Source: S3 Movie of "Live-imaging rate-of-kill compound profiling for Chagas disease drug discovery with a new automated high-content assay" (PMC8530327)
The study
The authors set up a live-imaging assay that follows the same host cells, infected with the intracellular parasite Trypanosoma cruzi, for days in the presence of test compounds, to obtain time profiles of compound effects.

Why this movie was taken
It is the example for benznidazole (50 µM), a drug approved for Chagas disease. H9C2 cardiomyocyte-line host cells express nucleus-restricted eGFP (green: host nuclei). T. cruzi (Silvio X10/7 A1) expresses the far-red protein E2-Crimson (red: parasites). Cells were exposed to trypomastigotes for 24 h, washed, incubated 6 h, then plated into wells containing compound and imaged in an IncuCyte Zoom with a 20x objective. Single panel, 0.40 x 0.34 mm, scale bar 100 µm. The printed clock runs from day 0, 0:00 to day 4, 10:00 over 55 frames, so about 2 h per frame; the methods state 3 h intervals. Clock zero is presumably the start of imaging, soon after plating.

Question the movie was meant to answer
How do the red parasites and the green-labelled host cells change over time under benznidazole, and when?

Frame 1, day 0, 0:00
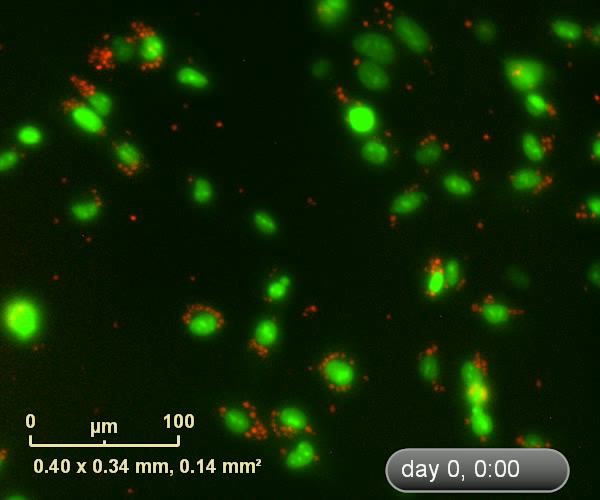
The system is an intracellular infection: T. cruzi living inside H9C2 cells of the rat cardiomyocyte line. In earlier work, trypomastigotes enter a vacuole, escape into the cytosol, round up into amastigotes and, after about a day's lag, divide by binary fission until they become trypomastigotes again and burst the host after several days. Benznidazole is a prodrug: the parasite's type I nitroreductase, which mammalian cells lack, reduces it to reactive products that damage parasite DNA, thiols and other molecules. The experiment asks how fast that chemistry stops or clears parasites, and whether the host cells survive and proliferate.

At this point infection is established and drug exposure has probably just begun. E2-Crimson parasites are compact bodies a few micrometres across, consistent with amastigotes, and they cluster around many eGFP nuclei as crescents or rings, placing them in the perinuclear cytoplasm. Load is uneven: some hosts carry a dozen or more parasites, others few or none, probably reflecting unequal invasion and perhaps early division. Isolated parasites far from nuclei may lie in unlabelled cytoplasm or outside cells. Most nuclei are smooth ovals, suggesting largely intact hosts; one has a small attached lobe, and the very bright, round ones may belong to high expressors or incompletely spread cells.

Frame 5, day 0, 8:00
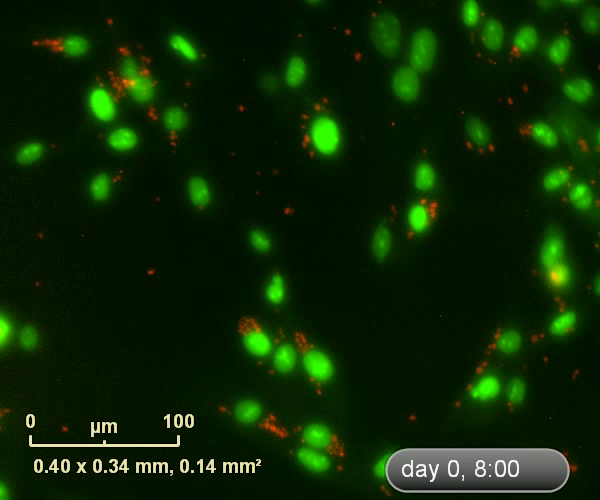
The parasite load is already slipping as benznidazole acts, while the host cells spread and crawl and carry their parasites along. The count of separate E2-Crimson bodies falls from about 190 to 135, a drop of more than a quarter, and most of the loss is among those close to nuclei. The survivors stay as bright as before, so whole parasites are disappearing rather than all of them dimming. In the study's vehicle-treated cells the same count rises by about half over these eight hours, so a normal pre-replication lag does not explain the fall. Tighter packing, which merges neighbours, and traffic across the field's edges could account for part of it; drug injury followed by breakdown is the likely main cause.

The larger groups still look intact. Two hosts that began with parasites ringing the nucleus have them as one-sided caps by 2 h, and other groups string into lines. In other work the short amastigote flagellum beats, yet this stage does not swim (PMC10128032), so the host's elongating cytoplasm is probably repositioning them. Nuclei shift by tens of micrometres and mostly stay smooth. One very bright round nucleus becomes a larger oval, as in a cell still flattening after plating, and the lobed one persists, suggesting a stable abnormality rather than mitosis.

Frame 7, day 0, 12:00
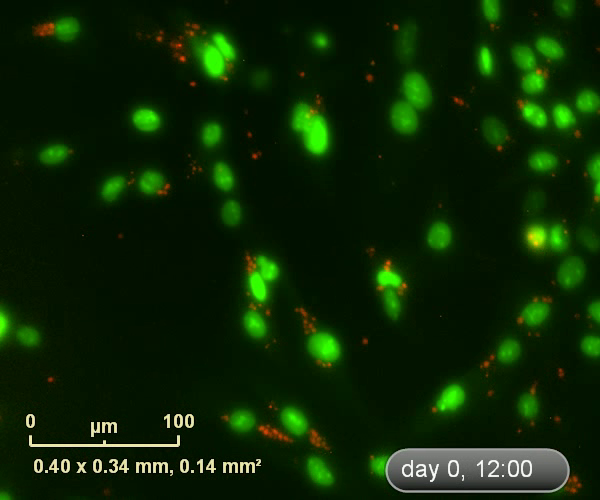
Benznidazole-exposed parasites keep disappearing while their hosts migrate normally. Only about 60% of the starting E2-Crimson bodies remain at 12 h, and the loss holds in the middle of the field, so cells crossing its edges do not explain it. The remaining bodies are not dimmer, which points to removal of individual parasites, probably injured by the drug and then broken down. In the study's vehicle-treated cells the count has roughly doubled by now, so this is loss against a background of active growth, and not merely a lag.

Infection does not visibly hold the hosts back. An infected cell from the lower-centre trio breaks away and moves about 35 µm to the lobed-nucleus cell, while another infected cell and a lightly infected or uninfected neighbour each travel roughly 40–50 µm, about 10 µm per hour. Nuclei deform along the way: the breakaway nucleus narrows and another bends into a bean, probably squeezed by cytoskeletal forces and neighbouring cells rather than dying, since neither fragments. Amastigotes still follow host shape: a trailing file beside one nucleus gathers into a compact cap, while a group between two lower nuclei stays drawn out. Some large groups therefore persist even as the total falls.

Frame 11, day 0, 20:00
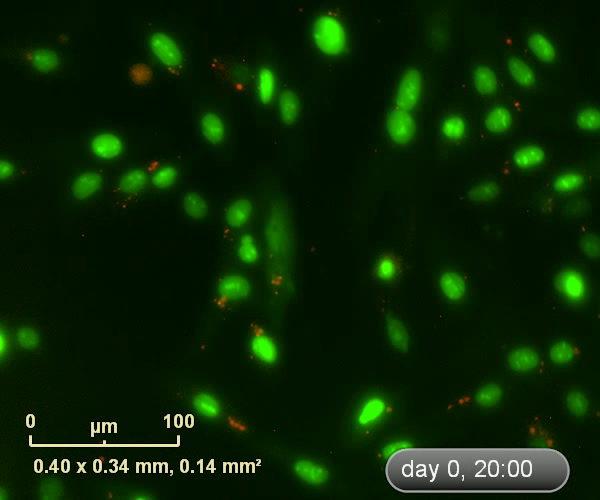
Parasite loss under benznidazole is now obvious in individual hosts: only about a quarter of the starting E2-Crimson bodies remain. The large upper-left group of amastigotes thins to a few bodies in a red-reporter haze beside a pale host nucleus, and the cap on the host at the far upper left fades to a small remnant. Because the fall has continued since the first hours and the surviving bodies now look slightly dimmer too, breakdown of drug-injured parasites is the likely main cause. In the study's vehicle-treated cells parasites have multiplied about threefold by this time.

The hosts meet different fates. The large infected cell in the lower centre already has diffuse eGFP at 14:00 and is a sphere by 16:00, as expected when the nuclear envelope opens in mitosis. A spread cell nearby, with parasites and eGFP still diffuse, is probably this cell after rounding; two daughters are not resolved, so division remains unproven and failed mitosis or nuclear leakage is possible. Another infected host's nucleus shrinks into a bright, compact ball as its discrete parasites give way to a faint E2-Crimson halo, suggesting host injury or death. A round body filled with E2-Crimson and almost no eGFP also drifts in at upper left by 18:00, probably the remains of an infected host.

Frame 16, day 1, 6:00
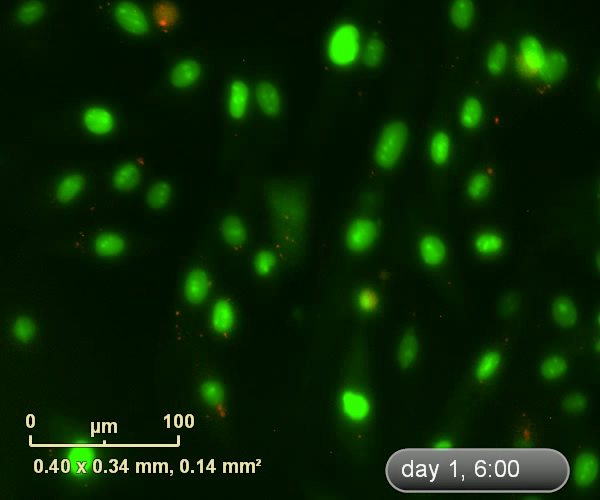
Benznidazole has now removed most parasites from most hosts. About 30 E2-Crimson bodies remain, against roughly 190 at the start, and those left are dimmer. Amastigote caps beside two central nuclei dwindle to scattered specks, and parasites in the diffuse-eGFP cell drop to a few points. Losses in several separate hosts make refocusing or movement a poor sole explanation; drug-injured amastigotes are probably being broken down. A small cluster near the lower-left host persists, so clearance is uneven.

Some hosts show diffuse E2-Crimson instead. The pale upper-left cell still carries discrete parasites at midnight, then contracts into a round body with diffuse signal by 6:00, suggesting that parasites released their protein as the host was dying. The compact cell I called probably dead re-elongated from 22:00 to 4:00 before rounding again, so that call was premature.

Most host nuclei remain smooth and motile. Two touching nuclei separate to about 60 µm, supporting distinct cells. The diffuse-eGFP cell still forms no clear nucleus, favouring leakage or failed mitosis over normal division.

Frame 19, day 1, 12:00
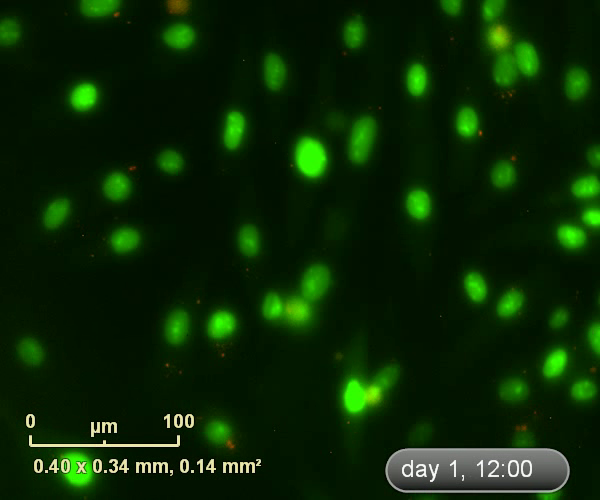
Benznidazole-exposed parasites are now few and scattered, and the survivors are not expanding. Small groups of E2-Crimson bodies persist beside the lower-left host and a few others, moving with them. Without growth in these remnants, the drug has probably blocked replication, but persistent fluorescence cannot show whether they are alive, dormant or dead.

The diffuse-eGFP host contracts from a broad wedge at 6:00 to a ball by 10:00, then lies against two neighbours at 12:00. Its few discrete parasites blur into an E2-Crimson haze as it rounds, partly because they stack out of focus. Death or detachment is likely, although another mitotic attempt is possible. Older compact bodies show both reporters or mainly E2-Crimson and do not respread; they shift among neighbours, suggesting loosely attached dying cells or remains.

Most remaining hosts look healthy: the brightest smooth nucleus travels about 80 µm in six hours, so at this stage parasite loss is not accompanied by widespread host collapse.

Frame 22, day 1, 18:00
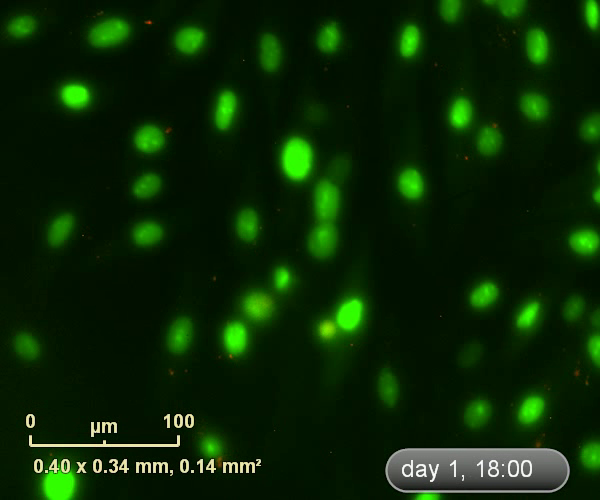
The rounded hosts now behave as dying cells or remains moved about by living neighbours. The diffuse-eGFP host does not respread or divide, so it has stayed round since about 10:00, which makes another mitotic attempt unlikely. It shifts from the central pair at 14:00 to another infected host roughly 70 µm away by 16:00, probably dragged or rolling. A smaller body carrying both reporters lies beside a very bright nucleus at 14:00, overlies it at 16:00 and is still with it at 18:00, although that nucleus has travelled about 55 µm in four hours. This suggests adhesion to its surface; engulfment is possible but unproven. The compact body among the upper-right nuclei is gone by 14:00, probably detached.

Benznidazole-exposed parasites remain sparse and show no regrowth. Specks still follow a left-hand host, and the lower-left cluster persists but looks dimmer, consistent with slow degradation of drug-damaged parasites or with refocusing.

Smooth-nucleated hosts keep migrating. Two central nuclei meet end to end by 16:00; they approached from separate positions, so this is not a division.

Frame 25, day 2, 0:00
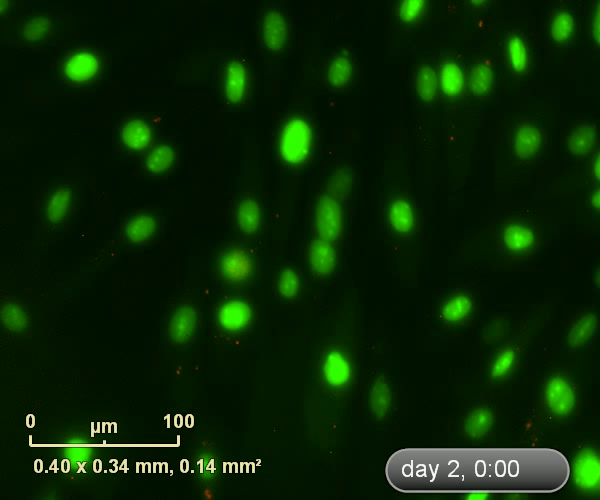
Benznidazole-exposed parasites persist only as a sparse residue, with no sign of renewed growth. Faint E2-Crimson specks still accompany the left-hand host and the lower-left host, and a brighter cluster remains near the bottom edge. Two days in, this still fits blocked replication with slow, uneven removal, though a few parasites could be alive but not dividing.

The small body carrying both reporters vanishes from beside the very bright nucleus by 20:00, favouring loose attachment and loss over engulfment. The round, diffuse-eGFP host still does not respread and drifts about 30 µm, as remains pushed by neighbours would.

Most hosts remain motile with smooth nuclei. The central pair parts to about 50 µm by 20:00, presses together by 22:00 and is again end to end at midnight, confirming separate cells in changing contact. A small compact nucleus below them enlarges into a textured oval, probably by reflattening, so compactness alone does not mark death.

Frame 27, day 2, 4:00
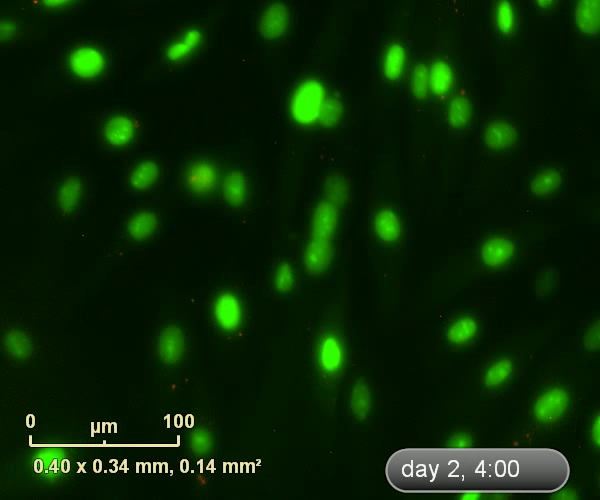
Host cells keep crawling and reshaping, while the benznidazole-exposed parasites remain a sparse residue with no regrowth. Two specks follow an upper-right host as its nucleus moves about 25 µm, so this residue probably lies inside that cell or on its surface. The E2-Crimson specks beside the left-hand host look sparser by 4:00, consistent with continuing slow removal or loss of focus.

The round, diffuse-eGFP host travels about 60 µm, touches a neighbouring nucleus at 2:00, then parts from it, keeping its shape and E2-Crimson patch. Transport without respreading further supports a dying cell or remains pushed or carried by live hosts.

One smooth oval nucleus shifts about 35 µm by 2:00 and becomes a bent, two-lobed body that persists at 4:00. Cytoskeletal squeezing or folding during migration is likely; a division missed between frames is possible, but the lobes do not separate. Another nucleus keeps its small bleb as it reaches the very bright one, suggesting a stable abnormality.

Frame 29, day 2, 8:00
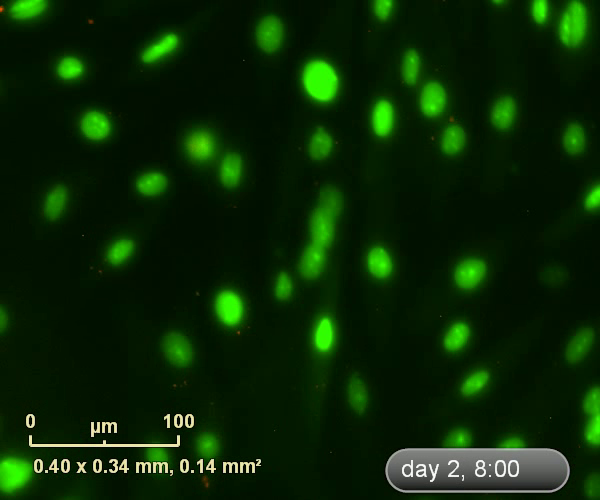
Host cells remain able to move and change nuclear shape, while benznidazole-exposed parasites show no regrowth. The bent, two-lobed nucleus straightens by 6:00 and is a single smooth rod at 8:00, favouring reversible folding over a missed division. The very bright nucleus and its blebbed neighbour part to about 40 µm, confirming brief contact between separate cells; the bleb persists.

Two E2-Crimson specks keep pace with the upper-right host as it moves about 20 µm, strengthening the case that this residue is inside it or attached to it. The speck beside the left-hand host is no longer clear, though defocus could hide it, and specks at the upper-left edge may simply have entered the field. In the round, diffuse-eGFP body, the parasite signal fades as it shifts about 20 µm without respreading, consistent with remains degrading or lifting out of focus.

One bright upper-left nucleus is missing at 6:00, and a smaller one lies nearby at 8:00; neither migration nor division can be assigned.

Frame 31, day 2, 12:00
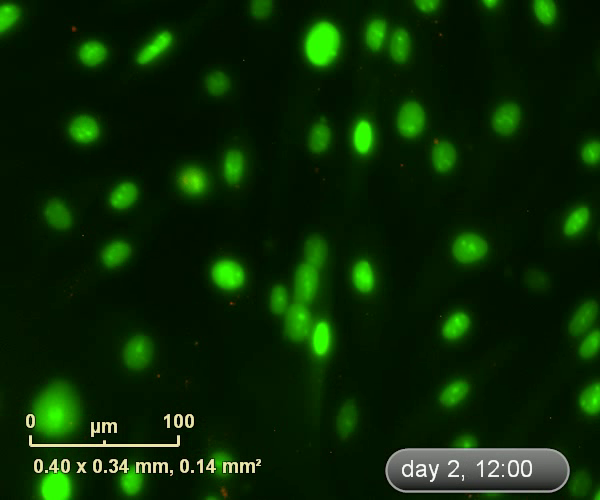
The host cells are still proliferating under benznidazole. A host at the top edge divides: its single oval nucleus at 8:00 is replaced at 10:00 by two dim, diffuse bodies about 25 µm apart, and by 12:00 these are two small, sharper nuclei about 60 µm apart. The daughters probably look pale because eGFP spread through the cytoplasm when the nuclear envelope opened and is still being reimported. At lower left, a very bright host becomes a large, hazy eGFP body by 12:00; mitotic rounding or detachment is possible.

Three central nuclei shift together by about 38 µm in single file, suggesting aligned cells streaming together, though a shared cytoplasm cannot be excluded.

Parasites show no regrowth. One E2-Crimson speck stays on the upper-right host's nucleus, but its partner drifts to nearly 30 µm away, weakening my claim that both belong to that cell. The round body's parasite patch is distinct again, so its earlier fading was probably defocus.

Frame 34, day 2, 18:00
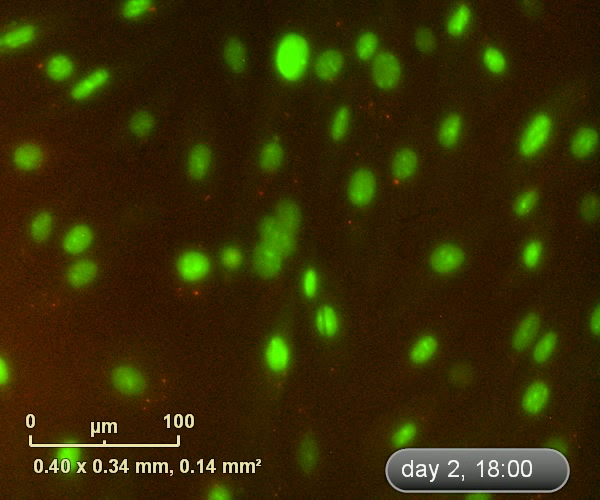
Host cells are still completing division after two and a half days in benznidazole. The smooth, elongated nucleus beside the blebbed one gives way by 14:00 to two small, compact nuclei about 60 µm apart. By 16:00 these reshape and sit roughly 120 µm apart, as daughters re-spreading and crawling away would. At lower left, the hazy body probably divided too, since two bright, touching nuclei appear nearby at 14:00, although neither can be followed securely.

Another nucleus develops a lengthwise groove by 14:00 that persists to 18:00, suggesting a deep envelope fold. The central nuclei crowd into an overlapping cluster as the bright one below separates from them.

The round double-reporter body travels about 75 µm from 14:00 to 16:00 and comes to lie over the left-hand hosts. A smaller round body near the cluster at 18:00 has more E2-Crimson than neighbouring nuclei and may be the same remains, but a hazy body at the left edge is another candidate, so the link is insecure.

Parasites show no convincing regrowth: a speck still follows the upper-right host, and the extra specks at 18:00 coincide with a field-wide E2-Crimson background rise. The same rise occurs at that time in the study's vehicle and nifurtimox movies, so it is not parasite growth here.

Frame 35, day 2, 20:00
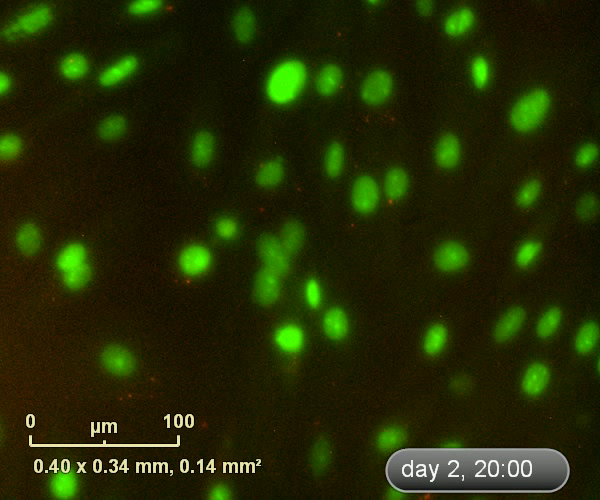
Benznidazole-treated hosts mainly crawl and rearrange over these two hours, with no clear new division and no parasite regrowth. The overlapping central cluster loosens, its upper and lower nuclei drawing apart until separate outlines show. Meanwhile two left-hand nuclei that were about 23 µm apart come to overlap, probably because their motile cells have crowded or crawled partly over each other. The lengthwise groove in the nucleus below the cluster is no longer evident, so the fold I described was probably reversible, or has turned or left focus.

The field-wide E2-Crimson background falls again, but parasite specks do not multiply. One still follows the upper-right host as its nucleus shifts about 15 µm, and a few remain beside the bright round nucleus left of the cluster and near the lower-left host. This residue could be dead material or non-dividing parasites. The small round body, probably remains, shifts about 20 µm without respreading.

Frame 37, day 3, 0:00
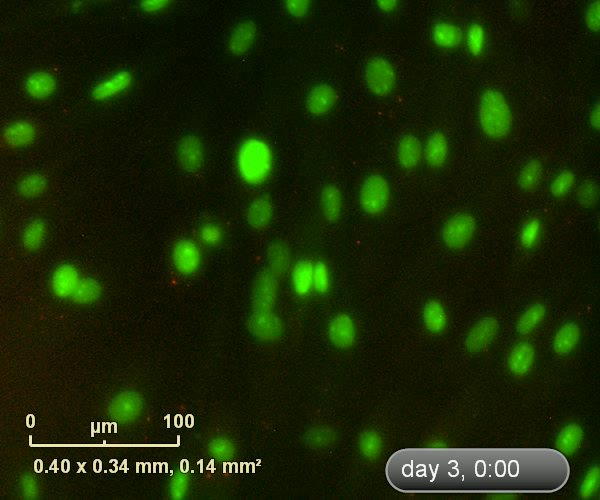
Benznidazole-exposed hosts keep migrating, with no clear new division, and the parasite residue neither expands nor disappears. Several nuclear pairs now look like fresh daughters but formed by convergence. The bright nucleus below the central cluster moves up about 40 µm, passing the pale cluster by 22:00, and lies flank to flank with a slender bright nucleus by 0:00. Two nuclei to the upper right close from about 40 to 20 µm. The brightest nucleus travels nearly 60 µm toward the blebbed one, so motility remains strong three days in.

The overlapping left-hand nuclei draw partly apart, supporting temporary crowding. The pale central trio instead stays together as a string, so a multinucleated cell becomes somewhat more plausible, though still unproven.

One E2-Crimson speck remains below the bright round host left of the cluster as it shifts, while a speck beneath one converging nucleus is lost by 0:00, through clearance, detachment or defocus. Nothing indicates renewed replication.

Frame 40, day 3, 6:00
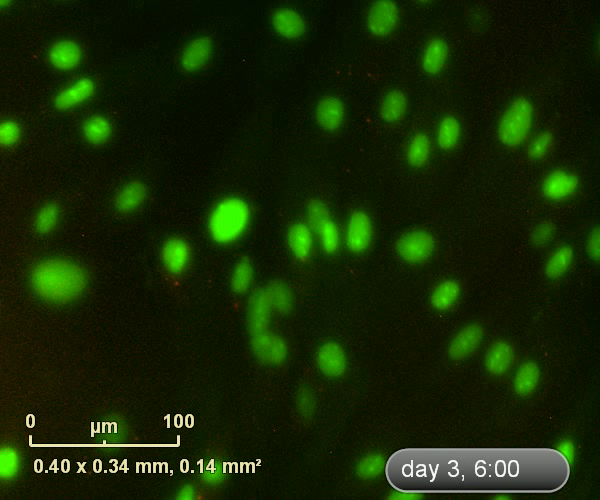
A host at the left is probably entering mitosis, and its state changes my reading of the overlapping left-hand pair. Their two nuclei stay in contact, tighten into one body by 4:00, and at 6:00 are replaced by a smooth, hazy eGFP oval nearly 40 µm long. This fits both envelopes opening together in one rounding binucleate cell, so my explanation of crowded separate cells now looks less likely, although overlap or detachment remains possible. At upper left, a nucleus near the edge has a similar neighbour by 4:00, and the two are about 60 µm apart at 6:00; this could be a division or a cell entering.

The pale trio curls into a hook while moving as a unit, further supporting a multinucleated or lobed cell. The flank-to-flank bright pair slides apart and rejoins beside other nuclei, as motile neighbours do.

The small round body beside the bright host is gone by 2:00, consistent with remains detaching. Benznidazole-exposed parasites show no regrowth; E2-Crimson specks still accompany that host and the blebbed one.

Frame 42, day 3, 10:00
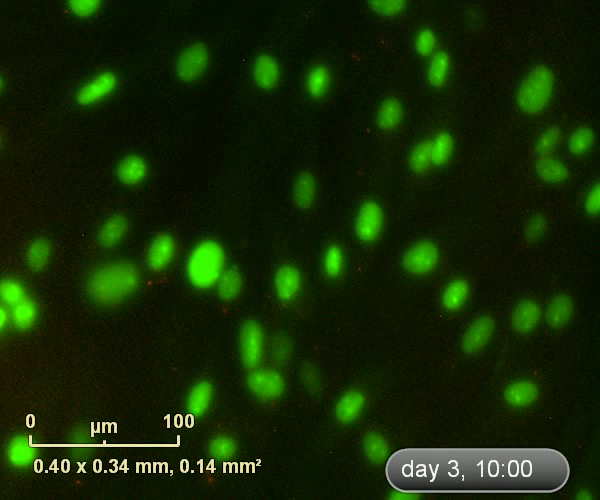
The suspected mitotic host at the left has not produced daughters. Its hazy eGFP oval becomes rounder by 8:00, then elongates again and shifts about 20 µm further by 10:00, staying diffuse for at least four hours. Normal division usually finishes sooner, so prolonged or failed mitosis, nuclear leakage or partial detachment now look more likely.

Elsewhere, motile hosts sort themselves out. The central cluster disperses into four smooth nuclei, confirming separate cells. At upper right, one lobed bright nucleus resolves into two about 30 µm apart; without a diffuse eGFP stage, overlapping cells separating is favoured, though a division missed between frames is possible. Three bright bodies cluster at the left edge, where one was visible at 8:00, so entry and division cannot be separated. The pale trio's upper member dims and separates from the others, slightly weakening the single-cell reading.

E2-Crimson specks still follow the bright round and blebbed hosts without multiplying, so the parasite residue remains non-expanding.

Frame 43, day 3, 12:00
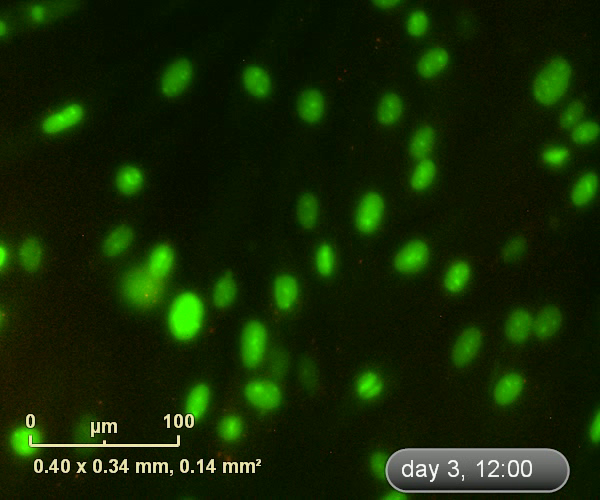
The hazy eGFP host at the left still shows no daughters. It rounds up to roughly 30 µm across, shifts about 20 µm and overlaps a smooth-nucleated neighbour. With eGFP diffuse for about six hours, failed or arrested mitosis, nuclear leakage or loosening attachment remain likelier than normal division. E2-Crimson specks now lie over it, but similar specks sat here beside the neighbour at 10:00, so the hazy cell has probably moved across them rather than gained parasites.

At the upper-left edge, an elongated host has eGFP filling its cytoplasm around a small, bright nucleus, with another compact body near its end. Recent division with incomplete nuclear reimport is possible, but unproven because no earlier mitotic stage is visible. The three bright left-edge bodies mostly leave view, so their origin stays unresolved.

Other hosts remain motile: the brightest nucleus moves about 35 µm from its blebbed neighbour, and a lower nucleus develops bright creases, probably envelope folding. Parasite residue shows no regrowth.

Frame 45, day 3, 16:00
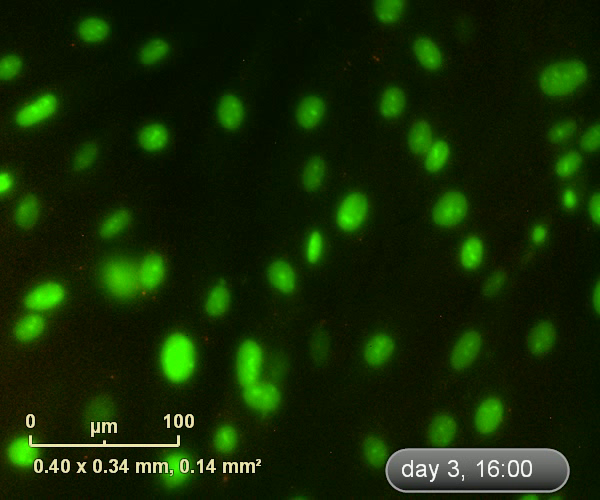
Host cells are still dividing in benznidazole on day 3. At the right, a smooth oval nucleus at 14:00 is replaced by 16:00 by two small, compact nuclei about 30 µm apart, as expected of fresh daughters. At upper left, another oval nucleus probably divided between 12:00 and 14:00: two small nuclei then lie about 70 µm apart, one well inside the field where none had been, and both enlarge by 16:00. Two nuclei touching at the left edge could instead be a division or separate cells entering.

The hazy host still has diffuse eGFP after ten hours and no daughters, making normal mitosis unlikely; arrested mitosis, nuclear leakage or detachment remain possible. E2-Crimson specks stay near its smooth-nucleated neighbour as the haze shifts away and back, supporting chance overlap. The creased lower nucleus is smooth again, so its folding was probably reversible.

The sparse parasite residue still shows no regrowth while its hosts multiply, consistent with benznidazole's parasite selectivity.

